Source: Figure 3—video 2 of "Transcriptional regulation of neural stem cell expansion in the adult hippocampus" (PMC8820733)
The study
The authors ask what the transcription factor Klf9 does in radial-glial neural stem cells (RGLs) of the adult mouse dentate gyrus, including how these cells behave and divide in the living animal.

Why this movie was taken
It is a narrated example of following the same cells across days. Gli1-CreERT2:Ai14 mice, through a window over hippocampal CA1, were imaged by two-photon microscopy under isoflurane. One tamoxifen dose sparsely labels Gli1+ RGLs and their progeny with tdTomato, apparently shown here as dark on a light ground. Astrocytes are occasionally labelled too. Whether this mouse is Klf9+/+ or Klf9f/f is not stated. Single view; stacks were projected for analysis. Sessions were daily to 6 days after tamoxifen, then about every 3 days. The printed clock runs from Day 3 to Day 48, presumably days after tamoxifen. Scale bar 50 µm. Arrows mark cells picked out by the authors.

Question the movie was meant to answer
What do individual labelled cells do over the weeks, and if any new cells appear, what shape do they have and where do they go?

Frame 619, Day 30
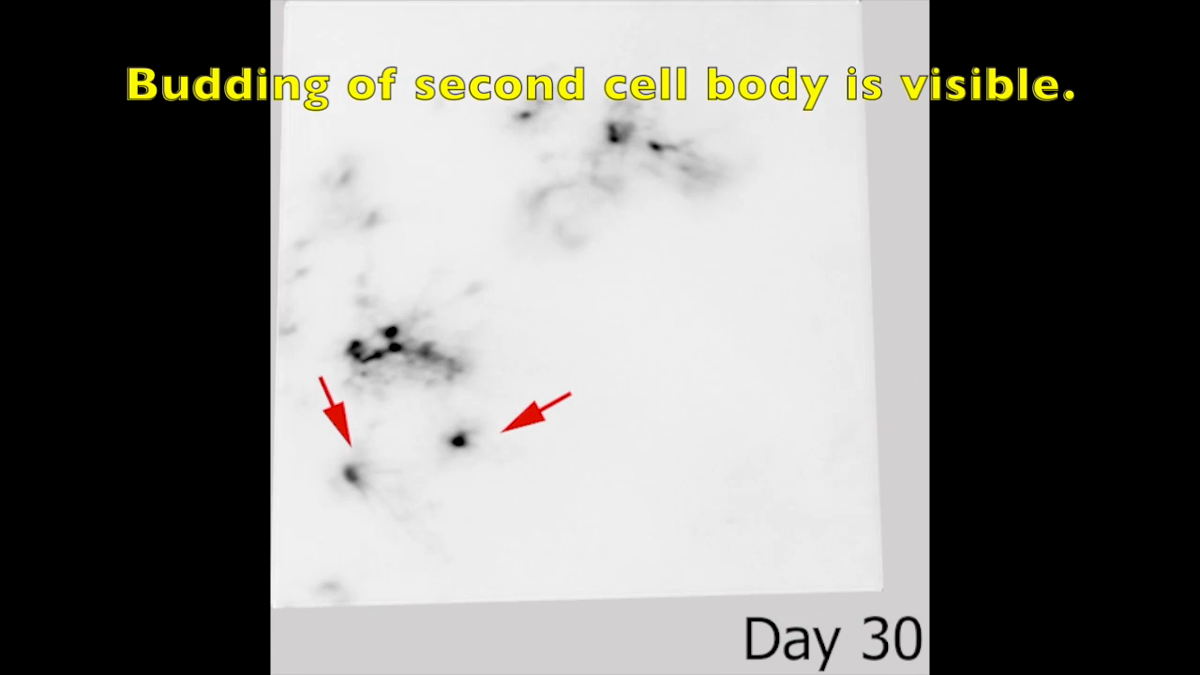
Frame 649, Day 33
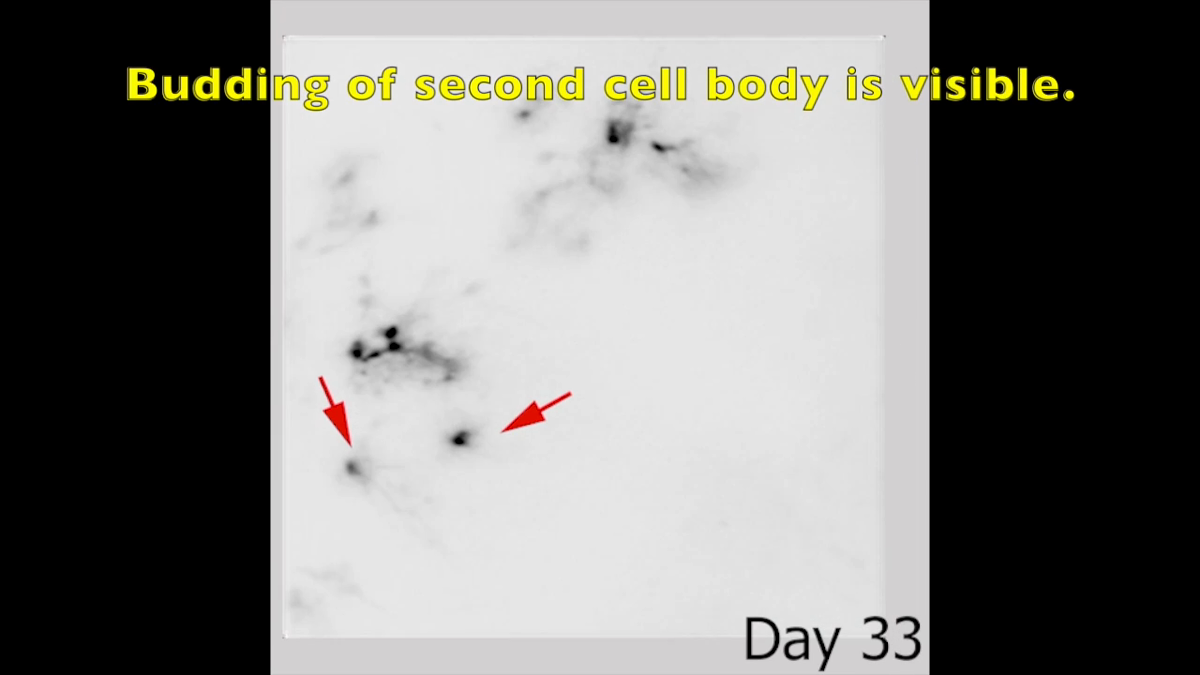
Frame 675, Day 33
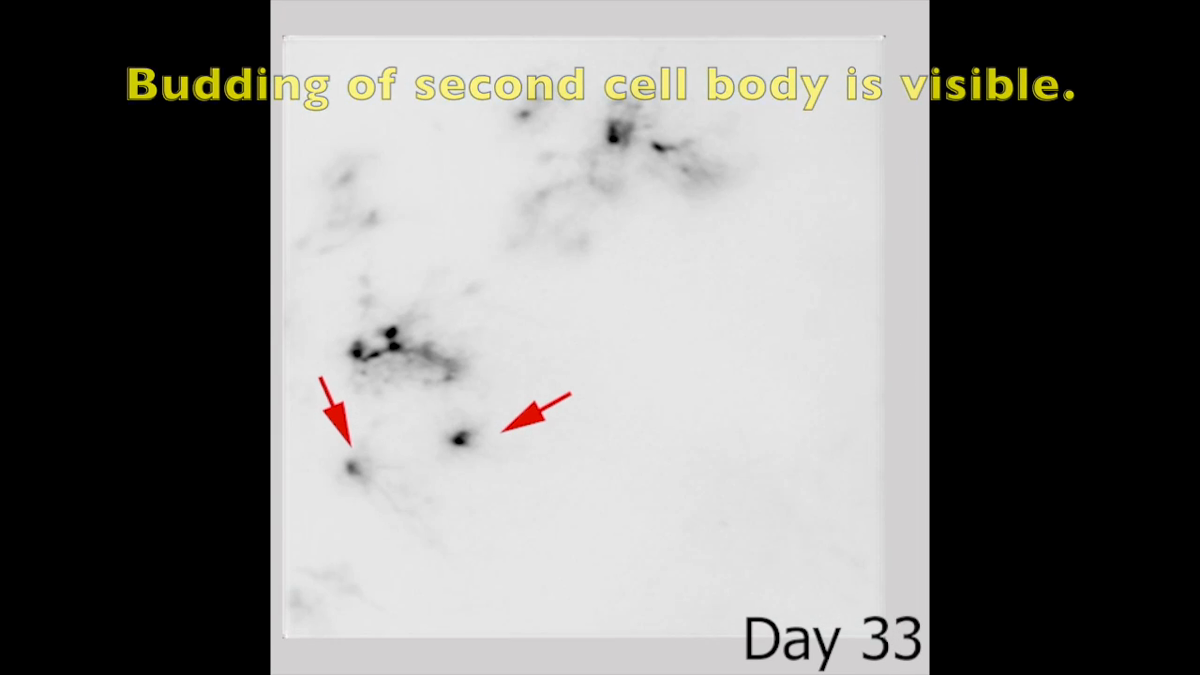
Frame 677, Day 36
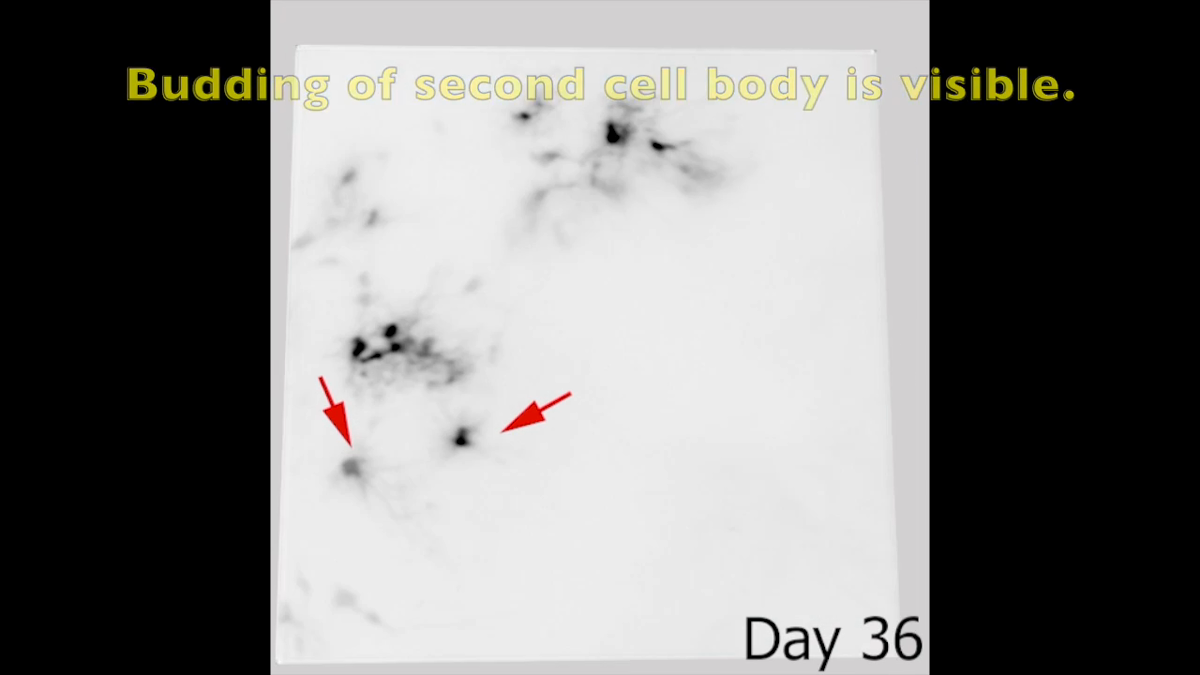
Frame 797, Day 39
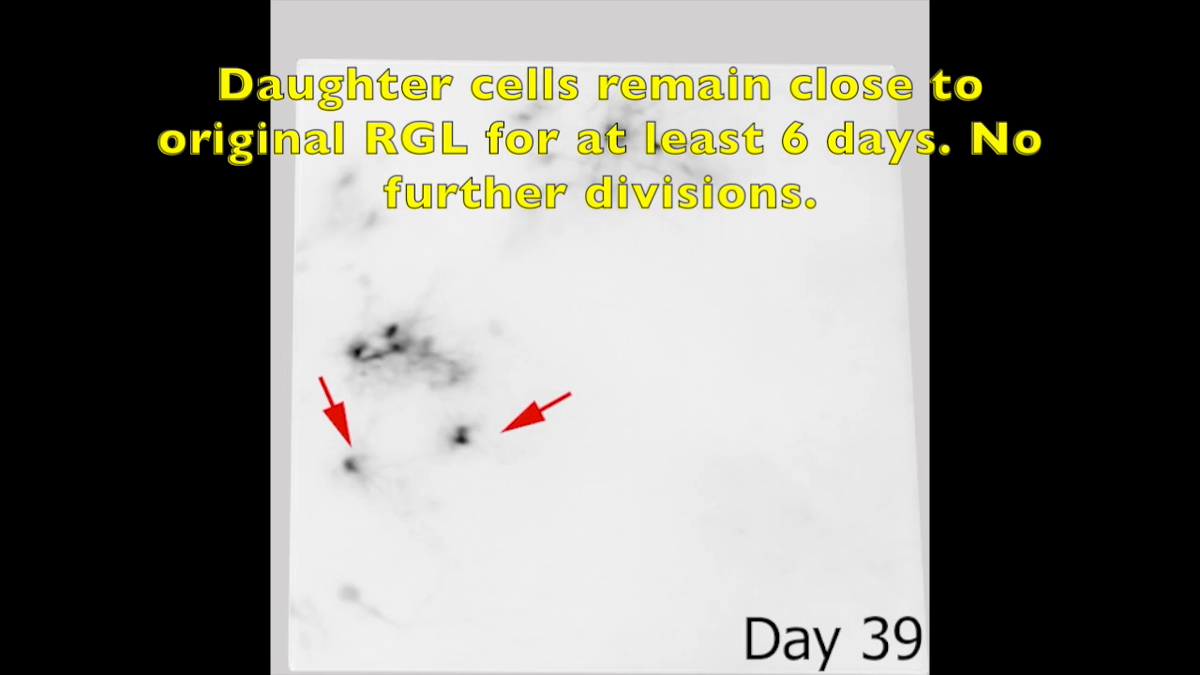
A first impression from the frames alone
A second body appears against a long-static RGL, with centres closer than a soma diameter. Seen: the cell is one compact body for weeks. It has a lobe at Day 33, is clearly enlarged on that side at Day 36, and has two peaks about 6 µm apart at Days 42, 45 and 48. By Days 45 to 48 it looks like two short stacked bodies with small side extensions. Known: RGL somata are about 10 µm across, so two full somata side by side should be farther apart. Inference: the daughters may be offset in depth, meaning a partly vertical division axis that projection hides, or the second body may be small. A branching or swollen process base could also give two peaks. The budding caption starts over Day 21, well before I can resolve a lobe, so the full stacks may show an earlier, axially hidden birth.

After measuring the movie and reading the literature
A second cell body appears beside a stem cell
One labelled stem cell in a living mouse's hippocampus looked like a single body for about a month, then from day 36 showed a second bright body about 6 µm away that stayed to day 48, as the authors' symmetric-division narration says; whether it is a separate cell cannot be proved from this movie.

In this one cell, a second lasting body does appear, and it is the event the authors made the movie to show. What cannot be tested comes first: with one projected view and no nuclei, neither depth nor separate cell identity can be checked.

Each printed day is one repeated still. Through Day 33 the cell is one compact body with a shoulder pointing upper right. From Day 36 signal lies directly above it: 0.14-0.24 of the main peak in 8 of 8 sessions from Day 12 to 33, 0.46-0.67 in 5 of 5 sessions from Day 36 to 48. Two separate maxima, 5.4-6.5 µm apart, appear in the last 3 of 18 sessions.

Several measurements cut the other way. The old shoulder fades as the new body rises, as a swinging process base would do. The other arrowed cell changes almost as much in the same interval, though it reverts by Day 39 while this cell does not. A neighbour shows large one-session changes and a lasting fall of 0.26. The main body shifts about 6 px against the field on Day 42-45. No resolved pair is seen in 0 of 3 other movies, including the paper's own 3-D symmetric pair. Against an optical cause, Days 24-27 were as sharp as Days 39-48 and show no second body, and the field from Day 33 to 36 registers at correlation 0.98 with 0.7° rotation.

Two parts of the first reading change. The Day 33 lobe lies along the shoulder seen since Day 12, not where the body appears, so it is not a demonstrated bud. And centres closer than a soma diameter rests on an assumed 10 µm soma; the single body here is about 8-9 by 6-7 µm at half maximum, so a 6 µm spacing is about one short-axis width. A partly vertical division axis is possible but not required.

I put a static daughter RGL becoming visible beside its mother between Days 33 and 36 at about 70%, with a process base at about 18%. The second peak is seen; cell, descent, birth time and axis are inferred.

The paper already says it: a static daughter adjacent to its mother whose body emerges over time, with similar series in Figure 3B and a GFAP+ pair at different depths in the supplement. Only a spacing and a timing for one cell are added. The budding caption begins over Day 21, but may refer to the other arrowed cell.

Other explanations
(a) A swollen, branching or swinging process base of one cell, about 18%. For: an upper-right shoulder exists from Day 12 and falls when the new body rises; the paper's 3-D 'after' cell looks like one soma with a thick process. Against: the new body is compact, lies 40° or more from the old shoulder, and is about 0.7 of the main peak on Day 48. Not excluded.

(b) A change of viewing angle or depth uncovering a body already there, about 8%, including an earlier hidden birth. For: warped frames; the left cell changes in the same interval; a 6 px shift on Day 42-45. Against: field correlation 0.98 and 0.7° rotation on Day 33-36, and the left cell reverts while this one does not. In-plane registration cannot test depth.

(c) An unrelated labelled cell arriving or starting to fluoresce, about 2%. Nothing seen approaching, at 3-day sampling.

(d) Saturation, blur or compression, about 2%. Unsaturated late days show the pair.

Birth near Day 21, as the caption timing might suggest: no upward signal before Day 36; the caption may refer to the left cell.

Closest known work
PMC8820733 (source, opened) is the nearest: same cell, same event, same interpretation. Left as new: only the measured separation and the Day 33-36 timing in one cell.

PMC12776475 (passages opened): 3-photon tracking of Gli1-CreERT2:tdTomato NSCs, compared with earlier 2-photon data; no sister-soma separation in the passages read.

PMC5821870 (passages opened): fixed-tissue RGL spacing, warning that close pairs need not be recent symmetric divisions; no time-lapse.

PMC8110946 (passages opened): NSC population behaviour; calls for intravital imaging of self-renewal.

Pilz et al. 2018, cited by the source for the same behaviour, did not come up in my searches and was not read.

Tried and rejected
First crop used wrong coordinates. First scale-bar script failed, redone. Fitted separations before Day 36 (3.0-6.3 µm) are not used as evidence, since the second Gaussian hardly improves those fits. Single-session ring changes were rejected as evidence, because two comparison cells show them too; only persistence is used. Videos 3/4 were searched for a second soma and none separates. Not run: a two-Gaussian fit at the left cell and other somata as a false-positive count. Not established: genotype, and whether this field appears in Figure 3B. On re-checking, three statements of my first draft were changed: the Day 33 upward value is 0.16, not 0.13; the neighbour's lasting rise is 0.14, not 0.15; and the simultaneous fall of the old shoulder and brief change of the left cell are now reported.

